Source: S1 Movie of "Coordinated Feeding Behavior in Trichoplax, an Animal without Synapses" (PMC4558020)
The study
The authors combine live imaging with electron microscopy to examine how Trichoplax adhaerens, a small disk-shaped marine animal with six known cell types and no synapses, moves and feeds on microalgae. It attaches to a substrate by its thick ventral epithelium, whose most prevalent cells each carry a single cilium, and locomotes by ciliary gliding.

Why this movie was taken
It is part of the basic description of locomotion. A live, unlabelled animal (Grell strain) is filmed in seawater on a cover glass during gliding. The view is of ventral cilia, apparently near the animal's edge as in the matching figure; whether algae were present is not stated for this movie. Single panel, differential interference contrast (DIC) on a widefield microscope, 60X objective; grey levels are optical contrast, with no fluorescent marker. Frames are about 7.6 ms apart; the clock at lower left is in seconds and runs from 0 to 1.311. The scale bar, in the first image only, is 10 µm.

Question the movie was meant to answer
What do the individual ventral cilia do while the animal is gliding, and how do the movements of neighbouring cilia relate to each other and to the substrate?

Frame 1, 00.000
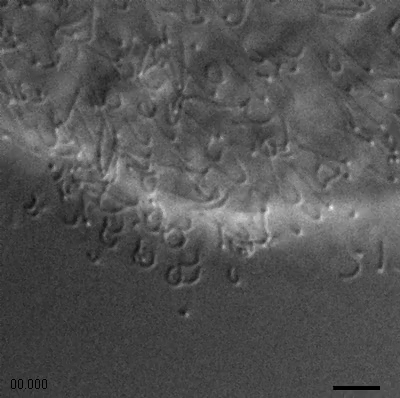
The ventral epithelium of Trichoplax is the animal's locomotory sole: most of its cells carry one motile cilium, with secretory cells between them. In other work, mucus-secreting gland cells line the ventral edge and mucus supports adhesion and gliding, while lipophil cells begin only about 100 µm farther in (PMC6737977), so this rim view probably holds mucus cells but no lipophils. In motile cilia generally, dynein motors slide the axonemal microtubules to bend the shaft. Here the tips or shafts must push on the glass, or on mucus coating it, to carry the body along. With no synapses known, nothing obvious dictates a common rhythm. The movie asks whether each cilium sweeps freely through water or makes contact and steps, and whether neighbours beat in phase, as in metachronal waves, or independently.

At time zero, cilia crowd the animal's underside and project past its curved margin over bare glass. They are caught in very different postures: hooks and near-closed loops along the rim, one smoothly curved cilium beside a nearly straight one about 6–7 µm long in view, and dots that are probably cilia seen end-on or only partly in focus. Immediate neighbours differ in bend, so no wave is evident, which hints at independent beating. A single instant cannot show beat phase, gliding direction, or which cilia touch the glass; the sharply focused distal segments are only candidates for contact.

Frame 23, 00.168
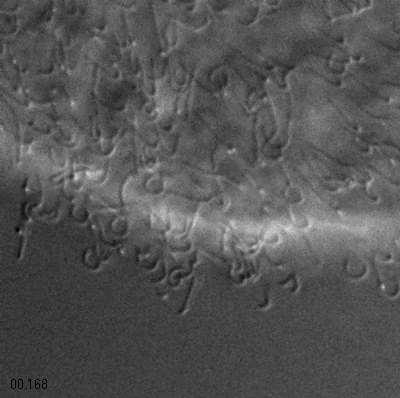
The whole animal glides over the glass at about 25 µm/s while its cilia take separate, brief steps. Tissue well behind the edge moves with the margin, so this is translation rather than spreading, and the path runs oblique to the margin, roughly 45° to its leading stretch. Ahead of the rim, a ciliary tip stays at almost the same spot from the start, and by 0.168 s a straight shaft reaches back from that spot to the body. A nearby loop also stays nearly in place as the margin approaches. The body has by then moved about 4 µm, so such fixed positions suggest the distal segments are held on glass or mucus, though DIC cannot show adhesion.

Further along the rim, one cilium is extended at 0.053 s, curls into a hook by about 0.084 s, and remains hooked close by at 0.168 s. Extension is therefore quick, probably the recovery reach, and the hook lasts longer, as expected if dynein-driven bending is loaded against the substrate. Neighbours extend, hook or vanish at different times, so independent beating gains support; no travelling wave is visible.

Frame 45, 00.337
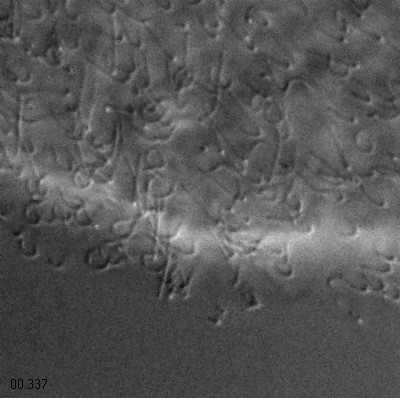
The cilia are stepping in short cycles: a quick reach forward, then a longer hold in one place. Beyond the rim, one tip appears by 0.253 s and stays almost fixed to 0.337 s. A second cilium, absent at 0.283 s, is extended at 0.306 s and hooked near the same spot by 0.337 s. Another, straight until about 0.199 s, bends into a hook by about 0.222–0.253 s and remains hooked. The body glides only about a micrometre during that bend, so active dynein-driven bending probably makes the hook rather than passive buckling alone. A distal hook dragging on glass or mucus could then pull the animal forward, although attachment remains inferred.

These cycles are out of step, again favouring independent beating. One caution is a pair of nearly parallel shafts now extended across the rim, which may be local coincidence; no wave spreads from them. The body keeps gliding steadily, nearly 5 µm over this interval, and the margin moves out about 2.5–3.5 µm along its whole length. Many brief, unsynchronised holds therefore go with smooth progress of the body.

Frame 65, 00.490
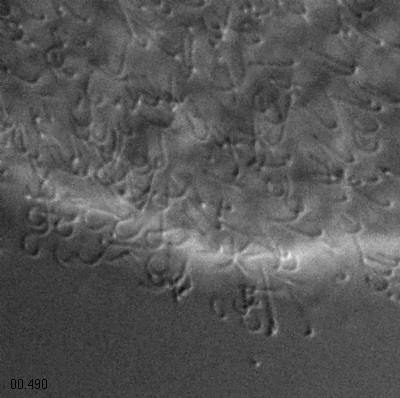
The animal keeps gliding, about 3.5 µm in this interval, on many asynchronous ciliary holds, some long. Just behind the margin, two hooks keep nearly the same places on the glass for the full 0.15 s while the body passes over them. Ahead of the rim, a tip appears by 0.360 s and its shaft is in view from about 0.368 to 0.437 s; by 0.467 s only the tip remains, close to the same spot. A second tip holds from 0.437 s with its shaft now extended behind it. Such varied holds suggest that each cilium's contact helps set its timing, although adhesion is still inferred.

The parallel pair flagged earlier is lost by about 0.391 s without starting a wave, so it was probably coincidence. Several neighbours on one stretch of rim are hooked together from about 0.437 s, but long holds would make such overlap common without coupling. Elsewhere at the rim, several shafts converge on one nearly stationary point from 0.391 s, perhaps a shared mucus patch or just overlapping cilia.

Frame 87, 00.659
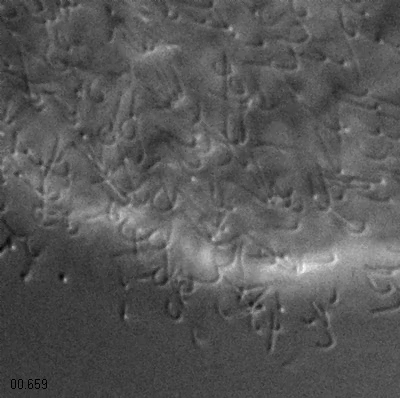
The cilia keep cycling through reach, hold and release while the animal glides about 4 µm over the glass. Ahead of the rim, one cilium is straight at 0.544 s and hooked by 0.575 s, then stays hooked to 0.659 s while shifting somewhat toward the body. If it is the same cilium throughout, its contact probably slips or drags under dynein-driven bending. Two neighbouring tips hold almost still, one from about 0.544 s and the other from 0.575 s. Further along, a tip first wanders forward, then sits at the end of a straight shaft and drifts rearward. Contact therefore seems to range from firm to sliding, though DIC cannot show adhesion.

The hooks grouped on one stretch of rim let go piecemeal. The middle ones open by about 0.53 s, an outer one lasts to about 0.567 s and is followed at 0.575 s by a straight shaft, and those nearest the body stay hooked beyond 0.6 s. Their overlap therefore needs no shared trigger. The convergence point also disperses by about 0.575 s, arguing against a lasting shared anchor.

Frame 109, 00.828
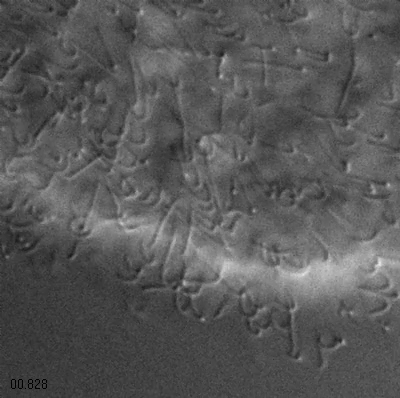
The animal glides almost 4 µm, much of it sideways along the sloping margin, so parts of the margin push out only about a micrometre while its cilia keep stepping. Contact again ranges from firm to slipping. Ahead of the rim, one hooked distal segment stays almost in place from 0.659 to about 0.797 s, as expected if it is held on glass or mucus. Nearby, a cilium reaches far forward by 0.713 s, is hooked at 0.744 s, then is progressively drawn back to the rim by 0.828 s. If it is one cilium, its tip moves rearward about 8 µm while the body glides only about 2 µm, so it must slide or have let go. Another tip is planted by 0.797 s, and its long shaft is still extended behind it at 0.828 s.

Farther along the margin, two forward tips linger, then vanish at different times. By contrast, several near-parallel shafts gather across the rim from about 0.774 s. That could be local mechanical coupling or chance; surrounding cilia do not join in, so independent beating still fits best.

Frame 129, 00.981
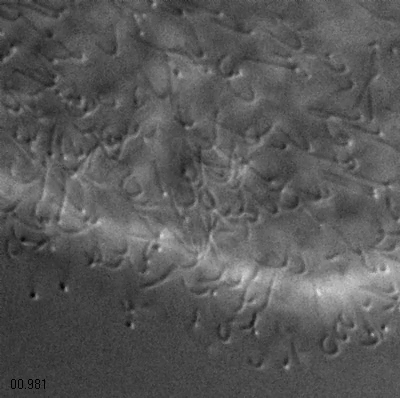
The cilia continue asynchronous stepping as the body glides about 4 µm and the leading part of the margin moves out more than 3 µm. The distal segment of the planted cilium from the last note keeps its place to about 0.97 s or later, although its bright tip fades and the shaft joining it to the body is lost from view by about 0.92 s. If it is one cilium throughout, its stance lasts at least 0.17 s. Next to it, two cilia reach ahead of the rim at about 0.86–0.89 s and are hooked by about 0.912 s, and a hook group stays there to 0.981 s. Neighbours therefore reach and bend while another holds, as expected if each axoneme runs its own cycle.

Along the flank of the margin, a shaft reaches onto bare glass by 0.943 s. By 0.981 s only a tip remains near its end, and a second tip has appeared beside it. Their shafts probably slope up out of focus toward the body, leaving only the tips near the glass, though DIC cannot prove contact.

The earlier parallel group breaks up by about 0.9 s without recruiting neighbours. Several shafts now converge at the rim, and a parallel pair stands elsewhere, but no wave spreads from either.

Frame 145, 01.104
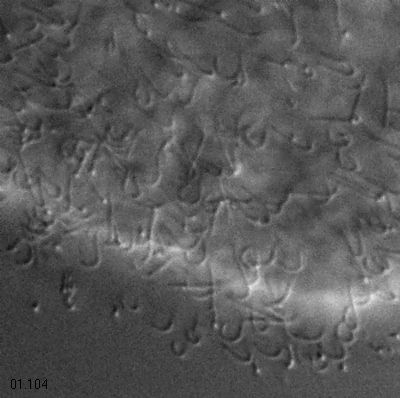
The animal's forward stepping shows its clearest sequence so far. Beyond the middle of the margin, two or three near-parallel cilia are stretched straight onto bare glass at 1.043 s. By 1.066 s hooks occupy that area, slightly nearer the body, and hooks persist there to 1.104 s. If these are the same cilia, dynein bends them within about 0.02 s, while the body glides only about 0.6 µm, so bending is again active and the hold outlasts the reach. Their ends all curl to the same side, the one the body is gliding away from, so bend direction seems shared, as expected of a rearward pull.

The shared timing could reflect brief mechanical or hydrodynamic coupling, but no wave spreads. Cilia on the leading bulge are already hooked during that reach, while tips persist along the flank. One of those tips stays nearly fixed to about 1.02 s, then one appears farther forward by 1.066 s, probably a new step.

The pair noted at the rim tilts sideways by 1.020 s, and shafts lie along the rim from 1.066 s. If they are the same cilia, the oblique glide probably adds to that tilt by carrying their bases sideways past slower tips; it covers too little distance to explain it all, so the beat may also include a lateral swing. The earlier convergence also disperses.

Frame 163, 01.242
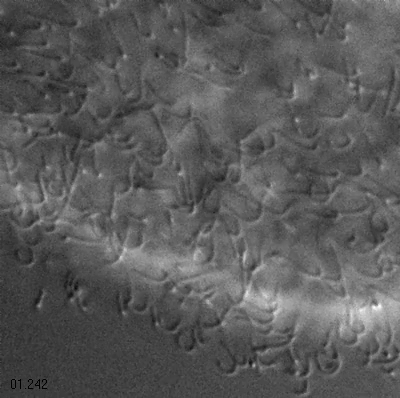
The cilia show both parts of the step side by side, with quick reaches at the leading bulge and long stances along the flank, while the animal glides about 3.5 µm obliquely to its margin. At the bulge, one cilium extends onto bare glass by 1.150 s, is hooked by 1.173 s, and its hook stays almost in place to 1.242 s. Meanwhile, the outermost tip of the flank barely moves throughout, and a short length of shaft joins it in focus from about 1.196 s. With the body closing in, more of that cilium probably now lies near the glass, as expected if the tip is held while the body moves up.

Several cilia at the rim of the bulge lie in nested, similar curves from about 1.173 s, perhaps because crowded shafts press on one another. No wave spreads from them. A tip appears farther ahead at 1.158 s and is replaced by one nearer the rim within about 0.015 s; another reaches out there by 1.204 s and is still extended at 1.242 s. Reaches thus remain staggered, and independent cycles, timed partly by contact, still fit best.

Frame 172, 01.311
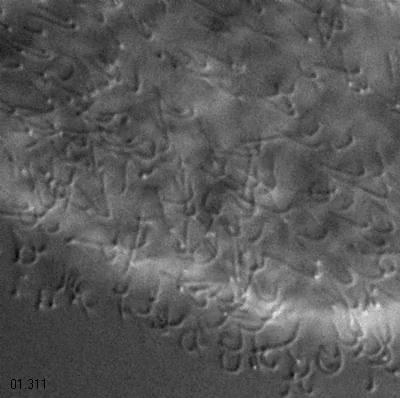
The cilia end the movie as they began, taking separate steps beneath a body that glides only another micrometre or two in these 0.07 s. Beyond the middle of the margin, one shaft reaches briefly onto bare glass at about 1.265–1.273 s, and by 1.288 s only hooks remain closer to the body, again a quick reach. Meanwhile, loops at the leading bulge keep nearly the same places throughout. On the flank, the long-held tip still barely moves, while additional shafts appear beside it by 1.304–1.311 s.

The nested curves at the rim thin out to mainly one long curved shaft by 1.311 s without a wave spreading, so local crowding probably aligned them.

Across the movie, the cilia reach fast, hook and hold, some firmly and some slipping, with neighbours largely out of phase. That fits independent dynein-driven cycles, perhaps timed by contact, whose many brief pulls add up to a steady glide of about 25 µm/s. Adhesion and force remain inferred, because DIC shows neither.

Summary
Monociliated ventral cells carry the animal over the glass by many small, separate steps. Each cilium reaches out quickly, bends into a hook, holds its place, then slips or lets go. One was hooked by 0.575 s after being straight at 0.544 s. At 1.043–1.066 s, hooks replaced straight shafts within about 0.02 s while the body glided about 0.6 µm, so dynein-driven bending, rather than passive buckling, probably makes the hook. Beyond the rim, holds often lasted about 0.1 s and some about 0.2 s or more (0.61–0.83 and 1.066–1.311 s). Another cilium was drawn back by 0.828 s, as if slipping or released.

The body glided steadily at about 25 µm/s, some 30 µm in 1.3 s, oblique to its margin, which therefore moved outward only about 13–22 µm, depending on place. At any moment some cilia hold while neighbours reach, which would spread the pull over time and keep the body moving without a common rhythm or synaptic control. Adhesion and force are inferred.

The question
The movie answers it partly. Individual cilia reach, hook and hold, clearest at 0.544–0.659, 1.043–1.104 and 1.150–1.242 s. Neighbours are mostly out of phase: differing postures share one stretch of rim at 0.000, 0.337 and 0.828 s, and two cilia reach and hook beside one that keeps its place at 0.86–0.97 s. No metachronal wave appeared: beneath the body, the activity of patches 5–10 µm apart was almost uncorrelated. Near-fixed tips under an advancing body (0.000–0.168 and 1.104–1.311 s) support intermittent substrate contact, and other tips slide. Under the body too, ciliary outlines stay in register with the glass over about 30 ms while the tissue moves on, and that match is lost within about 0.15 s. This agrees with reports that these cilia beat asynchronously and touch the substrate transiently in each stroke (PMC6737977). DIC cannot show whether tips adhere, touch mucus or bear force, and crowded, out-of-focus cilia prevented following one through many full cycles, so beat frequency is unresolved.

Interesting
1. Holds range from firm to slipping. Mucus patches or load may set how long a cilium stays planted. I am fairly sure of the variety, not the cause. Interference reflection or TIRF imaging of tips, on glass with patterned mucus or altered stickiness, would test it.

2. Small groups briefly align (0.774–0.9, 1.173–1.3 s) or reach together (1.043 s) without recruiting others, and one hooked group let go piecemeal (0.52–0.6 s). Crowding or fluid drag could couple cilia weakly; chance overlap is equally possible. Tracking many cilia and comparing phase correlation with shuffled data, then in more viscous seawater, would separate these.

3. The uneven advance of the margin needs little turning or spreading: tissue everywhere in view moved in the same direction at the same speed, and a curved edge carried obliquely pushes out less along its flank. Cilia at the rim often reach nearly straight out from the margin, yet the hooks I could follow curl toward the side the body is leaving. Timing may thus be independent while bend direction is shared across cells. I am confident of the oblique glide, less so of the shared polarity. Tracking ciliary beat axes before and after a turn would show whether bend direction is adjustable.

